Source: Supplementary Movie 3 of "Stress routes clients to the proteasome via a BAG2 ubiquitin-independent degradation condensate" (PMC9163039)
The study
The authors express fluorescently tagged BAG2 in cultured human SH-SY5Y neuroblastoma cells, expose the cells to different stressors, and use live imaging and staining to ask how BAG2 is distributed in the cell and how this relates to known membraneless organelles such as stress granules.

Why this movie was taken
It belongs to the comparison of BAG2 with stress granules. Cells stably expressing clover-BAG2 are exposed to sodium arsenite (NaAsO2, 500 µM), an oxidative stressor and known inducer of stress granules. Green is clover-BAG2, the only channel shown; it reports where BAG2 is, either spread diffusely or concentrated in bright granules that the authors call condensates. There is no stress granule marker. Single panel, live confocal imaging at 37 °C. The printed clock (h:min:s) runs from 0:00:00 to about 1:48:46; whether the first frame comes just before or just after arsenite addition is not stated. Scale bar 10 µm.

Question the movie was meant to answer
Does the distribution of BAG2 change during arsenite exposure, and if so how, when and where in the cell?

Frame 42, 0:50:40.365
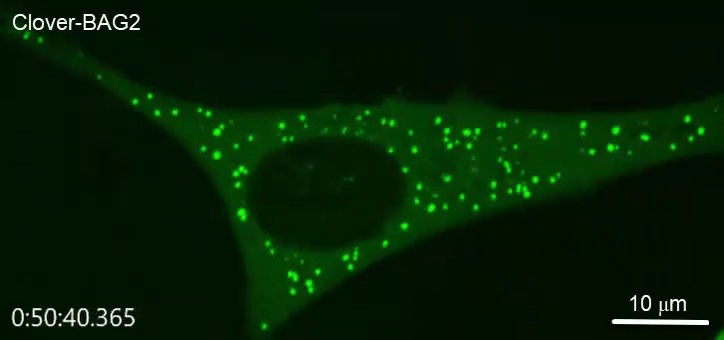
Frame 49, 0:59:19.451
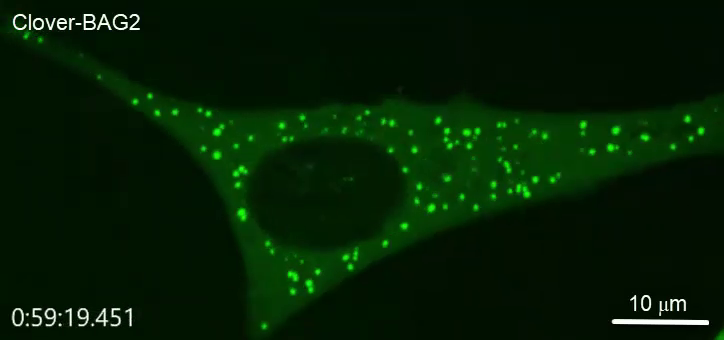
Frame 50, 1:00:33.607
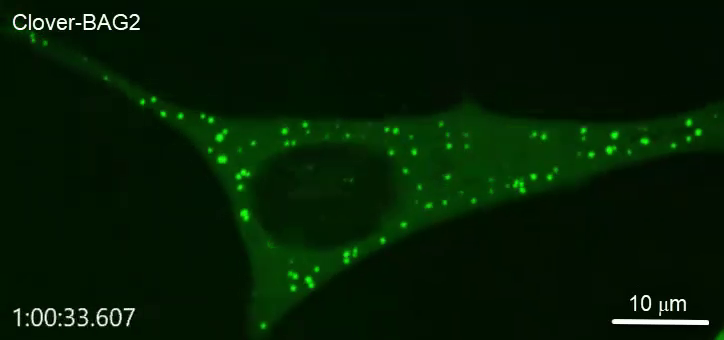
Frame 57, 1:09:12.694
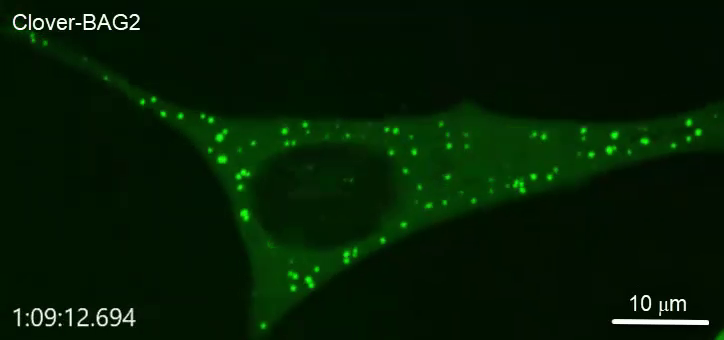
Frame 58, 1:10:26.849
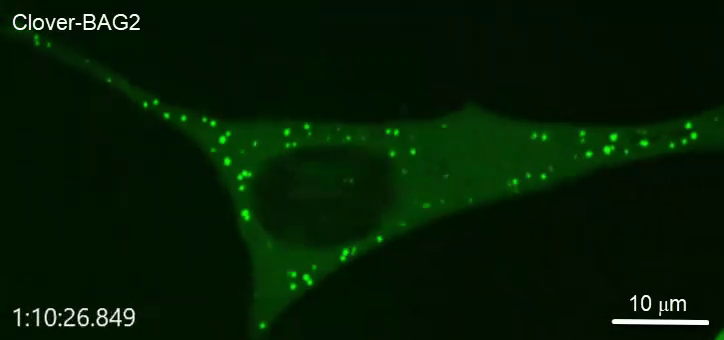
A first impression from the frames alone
BAG2 granule signal disappears from one region after about 40 minutes of near-constant number, as the cell contracts. Frames: about a hundred granules keep their number and neighbours to 0:41. Several then fade in the broad process at 0:51, with many more lost at 1:01 and 1:10, while granules a few micrometres away stay bright. Nothing returns and no new condensates form. Knowledge: arsenite-induced stress granules usually assemble in this period, and bath-applied arsenite should reach all the cytoplasm. Inference: local disassembly (for example from uneven chaperone, ATP or client supply), contraction-linked disassembly, or displacement of granules out of the imaged plane. Uniform bleaching cannot explain the regional pattern. If the loss is real, BAG2 bodies respond in the opposite way to stress granules and do so locally.

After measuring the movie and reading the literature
BAG2 granules vanish unevenly from an arsenite-treated cell
In one arsenite-treated cell, nearly all BAG2 granules in the wide process beside the nucleus disappear from view between about 40 and 80 minutes while most elsewhere stay; the paper already reports the clearance, and without depth information the uneven pattern could be local clearance or a change in cell height or focus.

This is one cell, without a z-stack, untreated control or volume marker. Those tests are what the 'local' claim needs, and none could be run.

Arsenite makes stress granules assemble, yet here BAG2 granules disappear. The observation holds: about 115 granules are detected through frame 41 and 54 remain at the end. The broad process beside the nucleus falls from 47 to 4, the distal process from 16-17 to 12. Of granules linked from frame 41, 3 of 47 survive there against 47 of 69 elsewhere. Three detection thresholds agree, and dimming frame 41 to 65% still leaves 46 of 47 detectable, so bleaching is not the cause. The remainder is not spared: its condensed area falls 46%.

Two corrections. First, the clock runs but the cell is refreshed only about every eighth frame; 'near-constant until 0:41' rests on five pictures, and the sudden losses are refresh steps of a decline sampled every ten minutes. Second, the cell changes shape. Its section and its nucleus shrink by about a third, and the nuclear edge facing the emptied region blurs at the step of greatest loss. Deeper granules go first in two intervals, but the order is reversed in the one before and absent later. A section moving through a rising or tilting cell could produce part of this. Against it, only 1 new proximal granule appears after frame 49 while 41 vanish, and distal granules stay bright.

The clearance itself is the authors' result: a 2.3-fold fall in area, 46% to 4% of cells with condensates, and less BAG2 protein. A focus error in one cell cannot give those numbers. One vinblastine-treated cell contracts and keeps its condensates, though the treatment differs. The regional pattern is visible in Fig. 2a but not described in the passages I read.

My judgement: real clearance is the main process here (60-65%), while the regional form is more likely geometric (about 50%) than biological (about 30%). Diffuse signal does not rise where granules vanish, which speaks against simple dissolution but is confounded by the overall decline. Low ATP is an unlikely trigger, as oligomycin increases BAG2 condensation. 'Opposite to stress granules' is supported by the paper; 'and locally' is unproven. My searches found no report of regional BAG2 clearance. Z-stacks with a volume marker would settle it.

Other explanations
1. Height or focus change as the cell contracts: about 35% as main cause of the loss, and about 50% as the source of its regional form (the remaining 20% is a mix of both). For: the nuclear edge facing the loss region blurs at the refresh step of greatest loss, the nuclear section shrinks and its relative signal rises; proximal granules lost at 49 to 57 and 57 to 65 lay deeper inside the outline (2.98 and 2.15 um) than those kept (1.66 and 1.30 um; p = 0.03 each, uncorrected). Against: reversed at 41 to 49 (1.82 lost, 3.12 kept, p = 0.02), no difference in the last three intervals; distal granules stay bright; 1 new against 41 lost. Escape: granules lying in one layer.
2. Real local trigger (chaperone, ATP, client supply or contraction): the 30% above. For: location outweighs size (flux AUC for loss 0.44; logistic coefficient 1.57 for region, -0.69 for flux). Against: 1 cell, no marker. ATP loss is a poor candidate because oligomycin increases BAG2 condensation in this paper.
3. Uniform bleaching or dimming: under 3%; 65% dimming keeps 46 of 47.
4. Compression: under 3% for the loss, but it creates the stepwise timing.
5. Movement into neighbouring regions: under 5%; counts there do not rise.

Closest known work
Nearest: PMC9163039 (source; passages and figures opened): same effect, same movie, apparently the same cell. Left as new: only the description of where in this 1 cell the loss happens.
PMC13142436 (opened by word search): BAG2 immune-degradation bodies; the search words matched only the reference list, so no arsenite clearance found.
PMC8467775 (opened by word search): nuclear proteasome foci form under hyperosmotic, not oxidative, stress; similar stress selectivity, but non-formation, not loss.
PMC6679407 (opened by word search): yeast hyperosmotic foci follow cell volume; within seconds and not arsenite.
Abstracts only: PMC5348499 (peroxide-induced actomyosin contraction of neuronal cells, no condensates); PMC9655878 (osmotically regulated MxA condensates).

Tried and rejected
Granule width as a defocus test: undecided, as a shrinking droplet and a slice leaving a droplet both look dim and narrow. Diffuse rise as a dissolution test: came out negative, but whole-cell signal falls throughout, so undecided. Size rule: outside the proximal region dim granules are lost more (AUC 0.24), and within intervals lost granules were usually already dim, also in the proximal region; in the whole cell location dominates. Edge-distance rule: two intervals for, one reversed, three without difference. Artificial blur of frame 41 lowers detection everywhere (proximal 47 to 37, rest 71 to 45), unlike the regional loss; it models uniform two-dimensional blur only, not a confocal section. Movies 1 and 4 are small magnified fields that move, so whole-cell counts mean nothing there. Counts near the nucleus include a few fixed intranuclear spots.

